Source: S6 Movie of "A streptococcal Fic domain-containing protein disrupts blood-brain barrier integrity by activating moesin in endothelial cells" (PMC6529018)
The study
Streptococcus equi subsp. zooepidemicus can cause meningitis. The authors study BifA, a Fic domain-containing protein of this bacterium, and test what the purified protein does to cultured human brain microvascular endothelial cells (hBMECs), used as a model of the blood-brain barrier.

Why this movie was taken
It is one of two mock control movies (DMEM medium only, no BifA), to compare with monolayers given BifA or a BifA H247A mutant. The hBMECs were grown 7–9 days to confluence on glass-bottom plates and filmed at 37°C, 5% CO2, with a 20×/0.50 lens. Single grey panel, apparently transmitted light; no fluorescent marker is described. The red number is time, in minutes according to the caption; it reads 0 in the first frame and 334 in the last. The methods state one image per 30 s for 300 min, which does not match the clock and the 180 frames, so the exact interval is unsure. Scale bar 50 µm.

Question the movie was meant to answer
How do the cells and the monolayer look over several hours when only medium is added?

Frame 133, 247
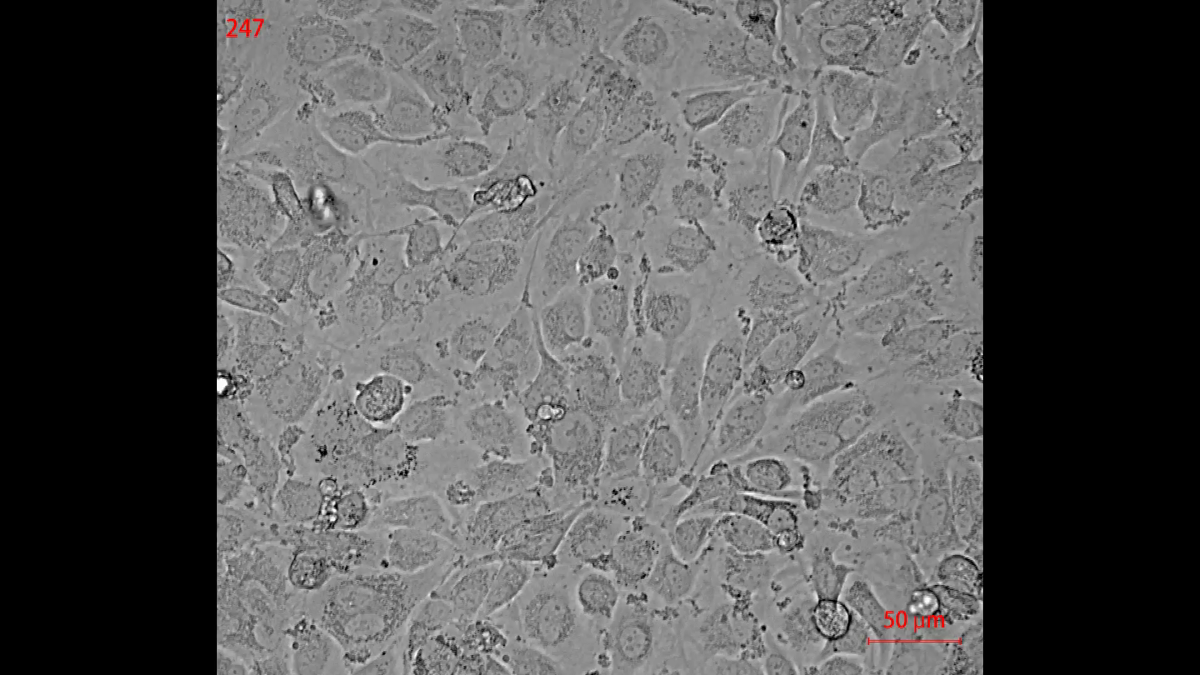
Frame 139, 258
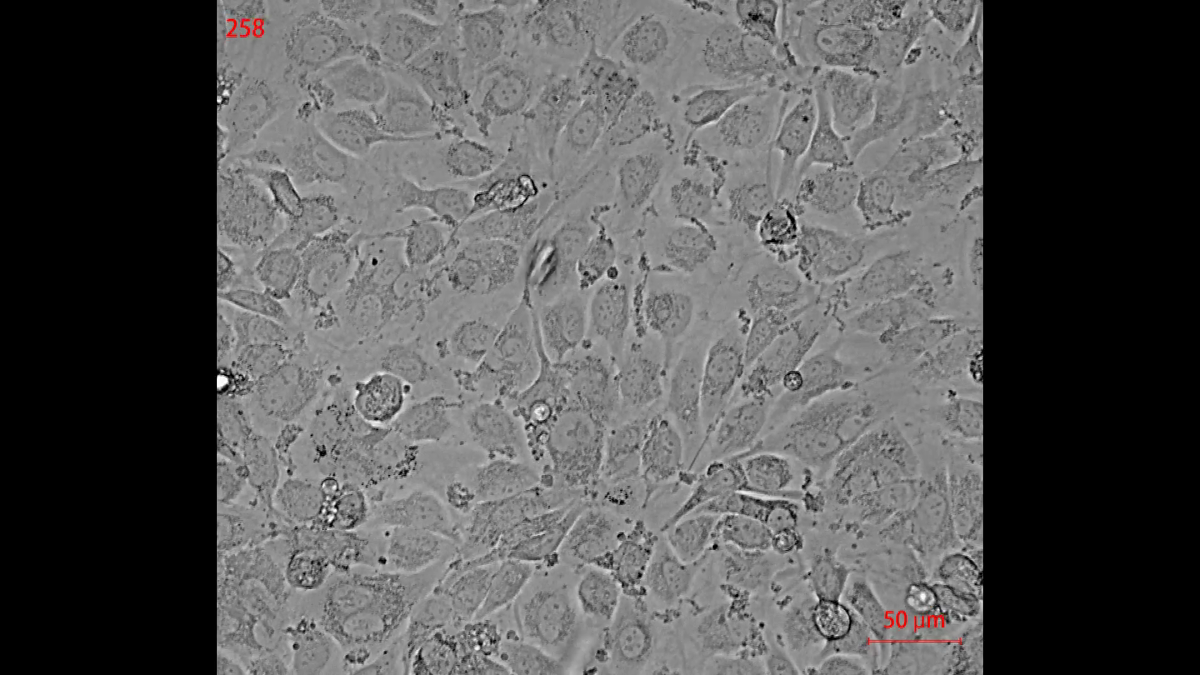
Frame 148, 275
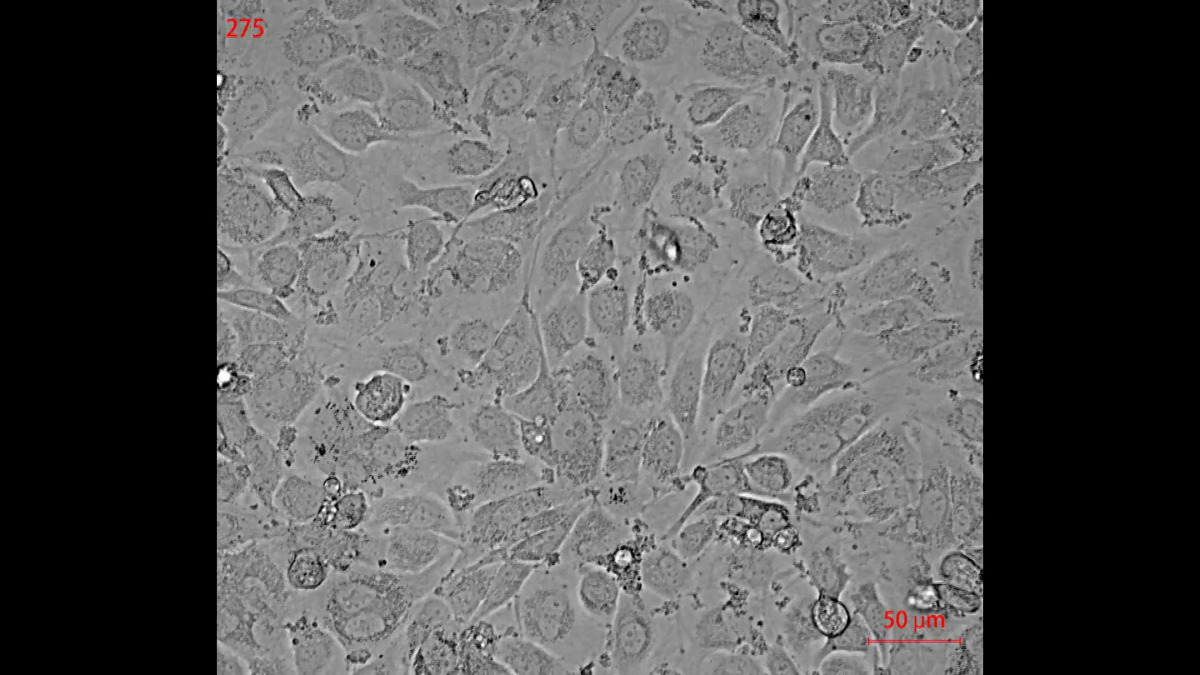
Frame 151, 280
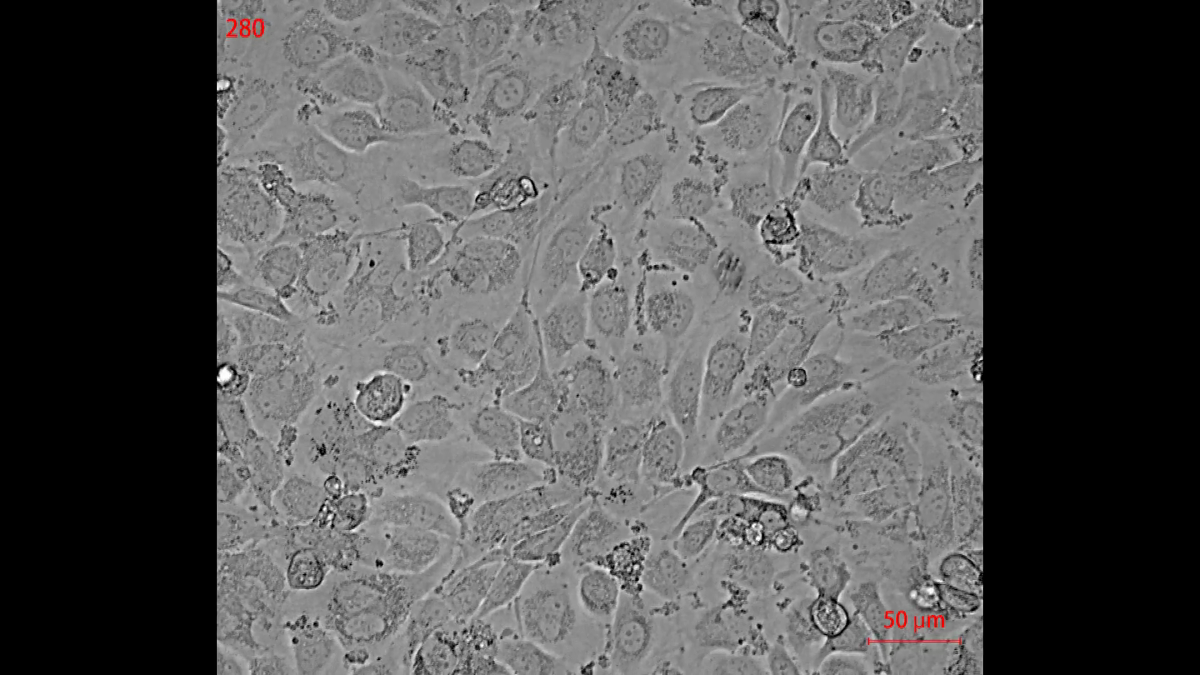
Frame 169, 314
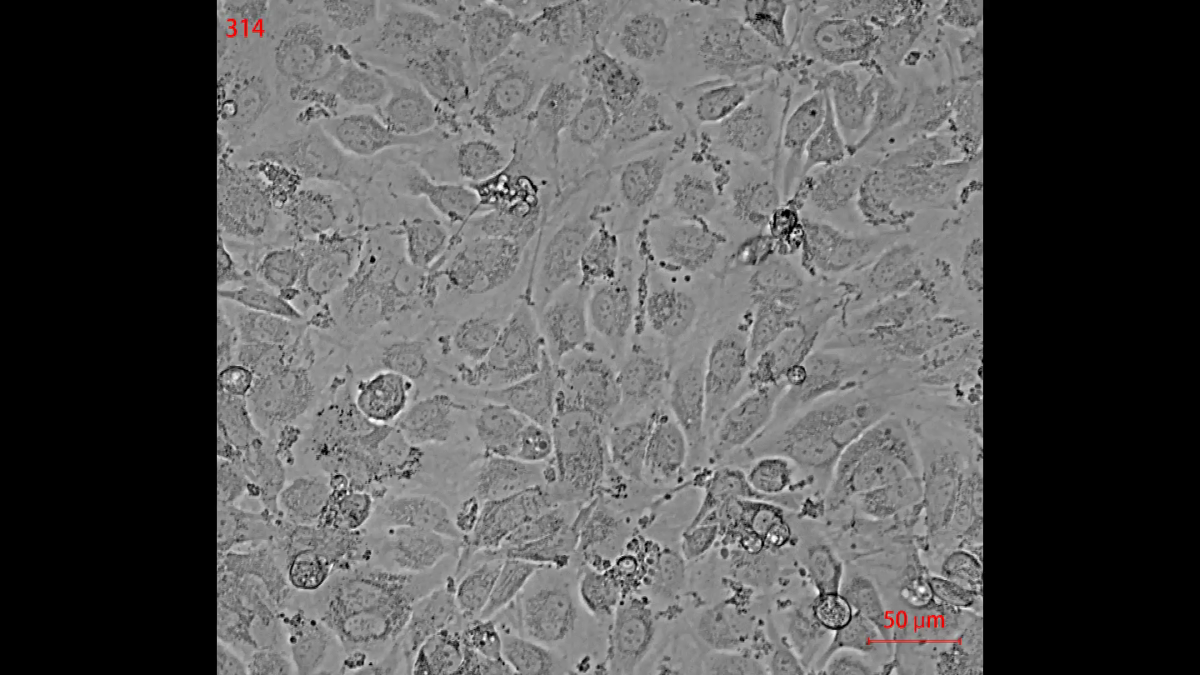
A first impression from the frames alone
Remains of a collapsed endothelial cell are replaced by an inclusion-bearing pocket at the tip of a nucleated neighbour. Frames: a small cell collapses at 231 into a bright sphere and beads, which persist to 272. By 274 they have given way, within about one frame, to a smooth-bordered area with two bright inclusions. By 314-334 this is a rounded, dark-rimmed body with dense contents at the tip of a nucleated cell. Knowledge: endothelial cells can engulf dead cells. Inference: non-professional clearance could keep a brain endothelial sheet closed after single-cell death. The one-frame switch seems too fast for ordinary phagocytic closure around an 11 µm target, so the sphere may first have collapsed or ruptured, with its pieces taken up afterwards. The long-process cell directly above is a candidate engulfer.

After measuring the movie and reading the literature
Dead cell's debris ends against or inside neighbour
In an untreated sheet of human brain endothelial cells, one cell suddenly shrivels, most of its bright remnant vanishes about 40 minutes later, and the debris left behind becomes a round pocket that appears to be wrapped by a living neighbour, though being truly inside it is untested.

No available test can show that this debris is inside a living cell: the movie is one transmitted-light plane without a membrane label, z-stack or acid dye. The one motion test I could run did not support it. From f158 to f180 the pocket shifts by (-2.3, +0.9) px while the left cell's nucleus shifts by (+7.1, -1.5), and their steps are uncorrelated. That test is weak, because two patches of one cell gave only moderate correlation.

What is seen is clear. In this mock-treated brain endothelial sheet, a small flat cell collapses between f124 and f125 (clock 231) into a refractile sphere with beads, the look of apoptosis. The remains sit for about 41 minutes. At f148 the sphere is gone in one frame: dark pixels in its zone drop from 157 to 4, while the bead zone goes 51, 14, 44. Whole-field sharpness does not change. So the switch is loss of the sphere, not conversion of all the debris. Detachment is a fair cause, since a sphere in S2 drifts off; lysis is the other.

A smooth-edged patch remains on nearly the dead cell's ground. The bright gap to the left nucleated cell closes by f156. From f164 one bright outline runs round both, and a new inner line borders the patch, which ends as a round, dark-rimmed, 15 µm pocket. Wrapping by the left neighbour is the best reading, at about even odds. A swollen ghost pressed against that neighbour, or debris over or under its edge, remain open. The long-process cell above, the first reader's candidate, stays separate.

The end state follows 2 of 9 corpses listed in this movie; the second reaches it gradually, without a switch. The other seven show no clear pocket, though several died late and two are ambiguous. In S5 one corpse is covered by a neighbour without a round pocket. I claim nothing for the other movies.

The source-paper passages searched do not mention death or engulfment in these movies. Fig 3B shows mock crops at 0 and 180 min, before this event, and Fig 6 has no cell images. In kind the behaviour is known: static hCMEC/D3 and HUVEC monolayers take up 15 µm beads, HUVEC take up dead HUVEC, and brain endothelium engulfs red cells and myelin debris. In zebrafish brain, microglia clear dying endothelial cells. What might be new is only a filmed, spontaneous case between sister brain endothelial cells, and that remains unproven.

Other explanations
1. The pocket is the dead cell itself, a swollen or lysed ghost abutting the neighbour: about 0.3. For: nearly the same footprint, smooth border at once, loss of refractility, no co-motion with the left cell, inner bright line. Against: gap closes and one outline surrounds both.
2. Debris above or below an advancing neighbour: about 0.2. For: single plane; the left cell's nucleus moved towards a nearly still pocket. Not separable here.
3. The sphere simply detached (explains the switch only): about even with lysis. For: a sphere in S2 detaches at about f98-104 and drifts off; floating bodies are common, and a streak appears near (570,528) at f150. Against: no displaced sphere identified at f148.
4. Focus jump or splice: rejected.
5. Long-process cell as engulfer: disfavoured.

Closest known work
Nearest: PMC7671188 (opened by passages): HUVEC and hCMEC/D3 static monolayers take up 15 µm beads and fibrin clots; in live HUVEC bead cups form in 2-4 h, fibrin is internalised within minutes, and HUVEC contacts stay intact. Same: static endothelial monolayer, cargo size, time scale. Differs: artificial cargo, confocal proof.
PMC6695441 (opened by passages): 21 normal cell lines take up necrotic cells of their own type; HUVEC 5.1% with dead cells against 0.3% in control. Same: endothelial cell taking up its own kind. Differs: added heat-killed cells, not brain endothelium.
PMC11959998 (opened by passages): review of brain endothelial cells as non-professional phagocytes (aged red cells, myelin debris, emboli). Differs: no dying sister cell in the passages read.
PMC6031709 (opened by passages): in zebrafish brain, microglia engulf dying endothelial cells. Differs: professional phagocyte.
PMC8085119, PMC5712531 (abstracts only): neighbours clear apoptotic cells in embryo and ovary.
Left as new, if real: a spontaneously dying brain endothelial cell, filmed, with its debris wrapped by a sister cell; 2 events in one movie, unproven.

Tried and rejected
Focus change, drift or splice at f148: none found. Co-motion of pocket with left cell: not found, weak positive control (a check was a first attempt that crashed). Search for abrupt losses in all movies: most S5 and S3 hits were not checked singly; those viewed were a dividing cell re-flattening (S5 f112-123), corpse fragmentation or fading (S5), granular debris (S3), a sphere drifting off (S2) and a fading sphere (S1). Search for the vanished sphere at f148-150: no certain match. Corpses c3 and c4 stayed as spheres and beads to the end; c5-c9 show no clear pocket. The 9 corpses were picked by eye, so the list may be incomplete.

